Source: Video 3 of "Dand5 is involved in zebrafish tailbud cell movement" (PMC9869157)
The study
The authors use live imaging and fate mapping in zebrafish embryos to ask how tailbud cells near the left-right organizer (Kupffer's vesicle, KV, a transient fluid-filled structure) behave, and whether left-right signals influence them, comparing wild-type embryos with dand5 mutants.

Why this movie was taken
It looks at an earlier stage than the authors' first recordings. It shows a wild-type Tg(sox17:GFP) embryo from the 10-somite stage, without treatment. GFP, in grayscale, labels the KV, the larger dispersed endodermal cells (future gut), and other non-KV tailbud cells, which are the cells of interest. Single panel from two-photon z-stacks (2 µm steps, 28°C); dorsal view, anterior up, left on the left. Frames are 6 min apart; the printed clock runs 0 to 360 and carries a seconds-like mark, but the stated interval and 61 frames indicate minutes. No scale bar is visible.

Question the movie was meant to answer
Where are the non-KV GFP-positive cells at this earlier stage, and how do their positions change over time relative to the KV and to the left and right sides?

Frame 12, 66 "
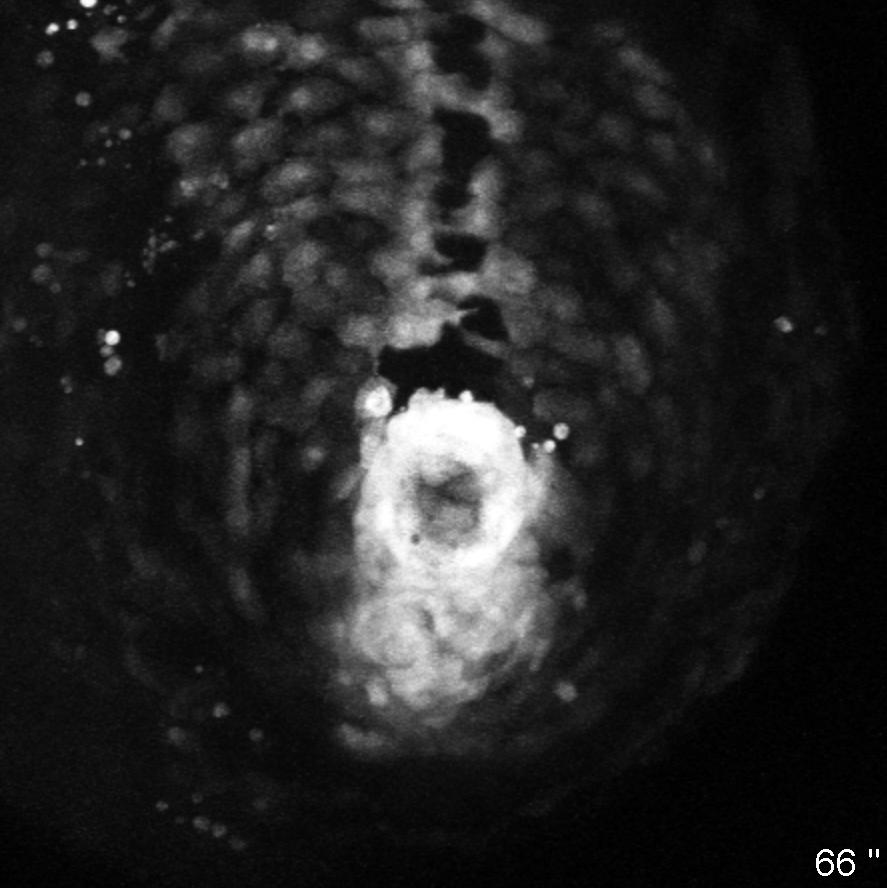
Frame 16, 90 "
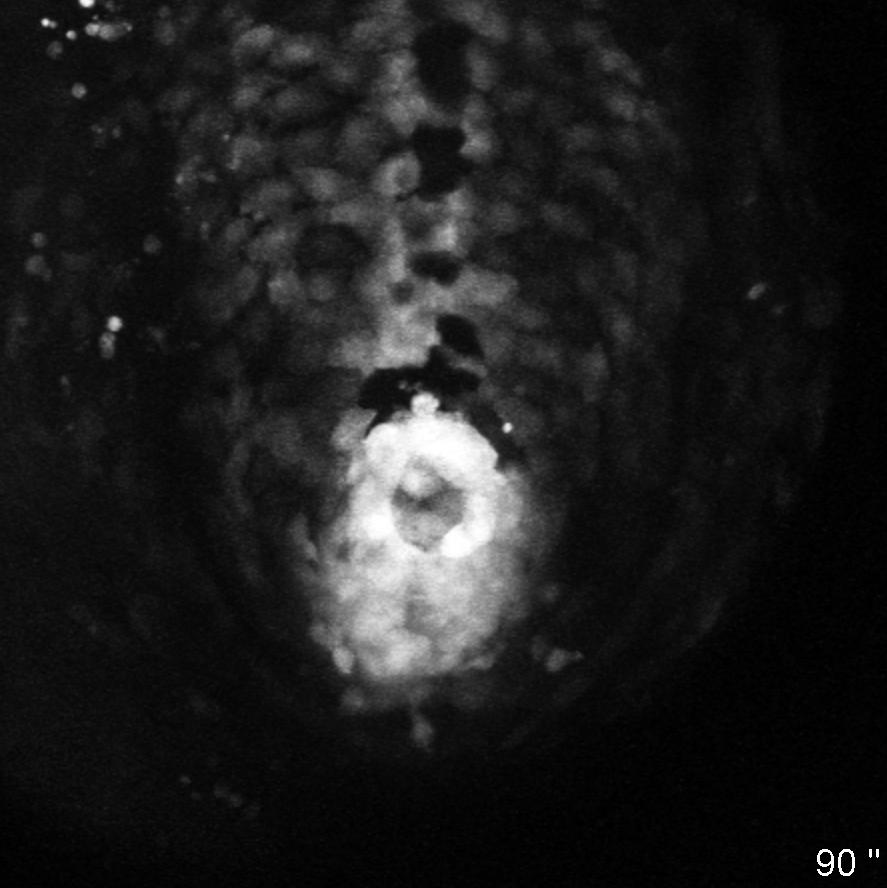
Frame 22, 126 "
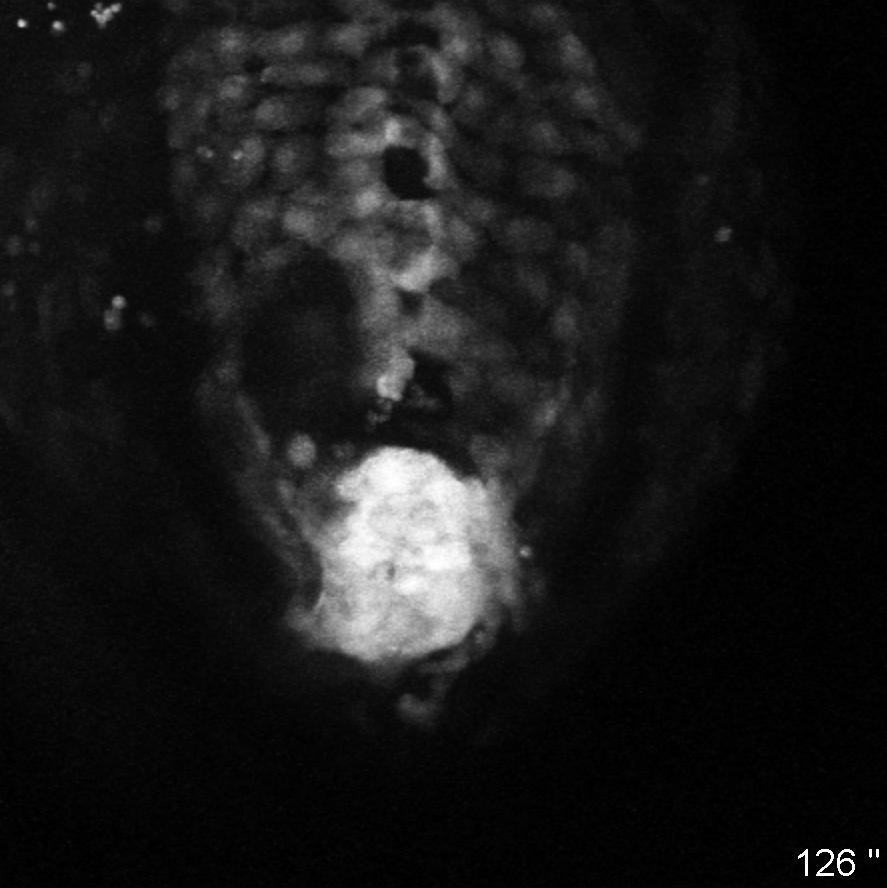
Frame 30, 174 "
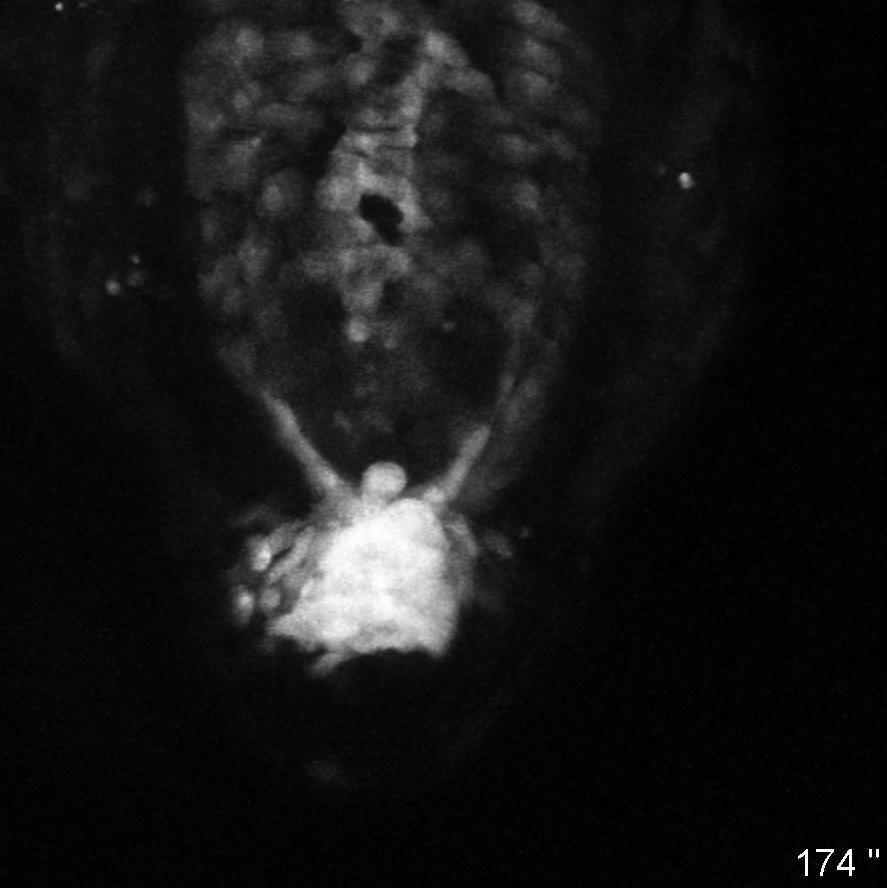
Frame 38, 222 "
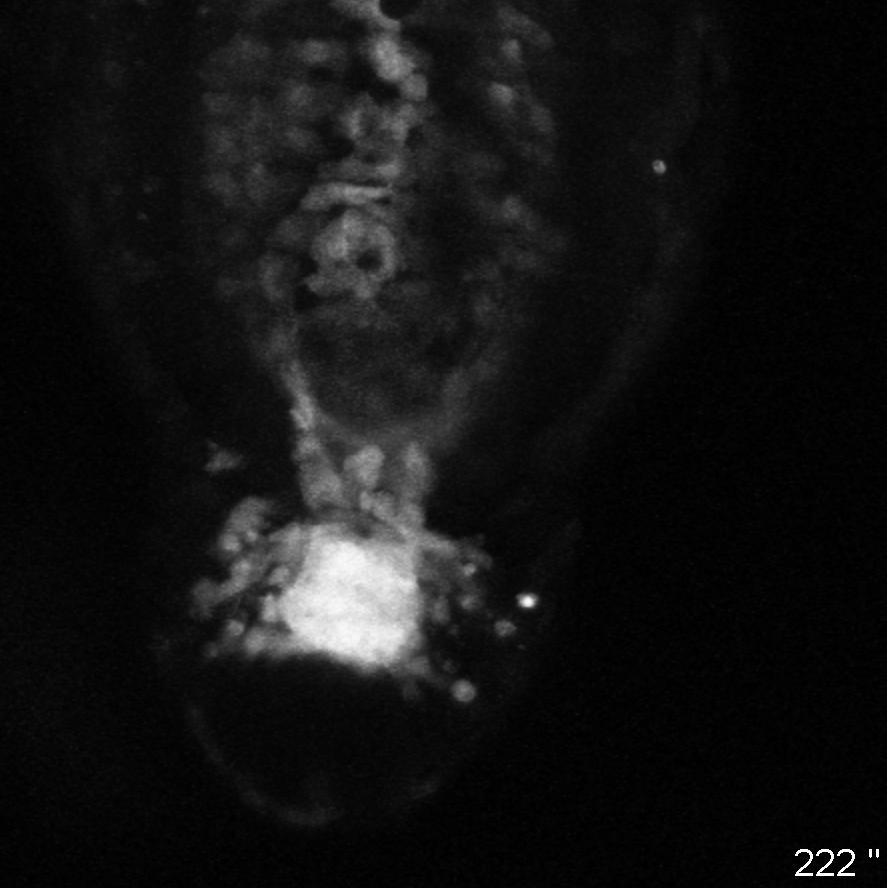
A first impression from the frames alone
The non-KV cluster stays cohesive until the KV reaches it, then disperses. Seen: only a few cells leave the group while the KV closes on it. Lateral cells separate from about 132-144, just after the lumen fades and the two masses merge. Inference: contact, pressure, released fluid or signals from the collapsing KV could trigger loss of cohesion. A shared developmental clock or mesoderm flow could also time both events, and tail curvature exaggerates the approach.

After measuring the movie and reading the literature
Tail cells scatter around the organiser's arrival
In one zebrafish tailbud, a compact group of glowing cells sheds a few cells while the left-right organiser presses into it and spreads widely only after the organiser's cavity has closed; the authors already report the link with the organiser's arrival, and nothing here shows what causes the scattering.

What would decide this cannot be run here: there is no 3D stack to date contact, no embryo with the Kupffer's vesicle (KV) removed or delayed, and no second colour to tell KV cells from cluster cells.

The sequence itself is partly real, in one embryo. The KV and the back edge of the GFP mass converge, and lumen contrast falls from 0.70 at 78 min to 0.11 at 126 min. Lateral cells become obvious at 138-174 min; the measured posterior spread rises later, from 180 min on the left and about 234 on the right. The earlier fall in mask solidity is confounded by bright arms in front of the KV, and blob counts show no step at lumen loss.

'Cohesive until the KV reaches it' fails as a test: the masses touch in projection from frame 1. At least two cells separate with the lumen visible. A right-hand cell is joined to the cluster in frames 1-3 and separate in all 14 tracked frames from 18 min; a posterior cell draws out a process at 78-84 min and is free by 96. Against this, the right-hand cell does not migrate clearly anteriorly, and both events follow apparent contact, so they exclude lumen closure as the first trigger but not contact. In the second wild-type movie cells are out while the lumen is open or fading. In the dand5 mutant movie isolated cells already lie lateral while a gap is visible in projection: one mutant embryo.

The favoured cause, inferred, is a programmed exit of somite precursors: 88% of cluster cells end in tail somites. A KV push or signal stays open, since the KV is near in every movie. A third possibility is that the late wave includes KV cells: in this reporter line and in a KV-specific one, they undergo EMT and disperse straight after collapse (PMC12211557).

The finding is in the source paper. Its Results call the KV the apparent driving force and leave the cue untested, its Discussion proposes pushing, its Video 3 legend states the timing, and Figure 2 shows this embryo. Figure 1 begins too late to help, and KV shape is compared only at 8 somites. What remains is a small caution about early separations and a possibly mixed late wave. A KV-specific second colour, tracked in 3D with the KV delayed, would decide.

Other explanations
1. KV push or signal triggers exit (the authors' view). For: 3 of 3 movies have the KV close by or in contact; Fig 2C and Video 4. Against: lateral cells before visible contact in 1 mutant movie; no perturbation. About 0.3 as main cause.
2. The late wave is mainly KV cells dispersing after collapse. For: in Tg(sox17:EGFP) and KV-specific Tg(dand5:EGFP), KV-derived cells undergo EMT and dissipate directly after collapse (PMC12211557). Against: the two followed early cells come from the cluster edge; fate mapping of the cluster gives somite. About 0.2 as main source; about 0.5 that it contributes.
3. Tail uncurling, projection and dimming expose cells. Adds to the apparent approach; unlikely to make discrete new cells alone. About 0.1.
4. Fluid released from the lumen: cannot explain separations with the lumen open; untested for the late wave.

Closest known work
PMC9869157 (source, opened): same movie, same observation, same causal suggestion; does not relate exits to lumen closure. PMC12211557, Hoeksma and den Hertog 2025 (opened by passages): same reporter, dispersal directly after KV collapse, attributed to KV-derived cells rather than to a posterior cluster; cites Ikeda et al. 2022, not found in my search. PMC5800858 and PMC8296657: in search lists only, not opened. Sanematsu 2021: cited by the source, not found. Left as new: only that a few cells separate before the lumen closes, and that the late wave could be a mixture.

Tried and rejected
Mask solidity as onset: anterior arms enter the mask. Threshold-45 reach and blob counts before about 70 min: background cells and debris; blob counts show no step at lumen loss. Automatic midline trough as KV-cluster gap: unstable. Detached-object counts per side in main movie: noisy. Video 5 isolated-object counts (1-4 left, 2-5 right, no steady rise): fusing and splitting masks, used only for presence at time 0.

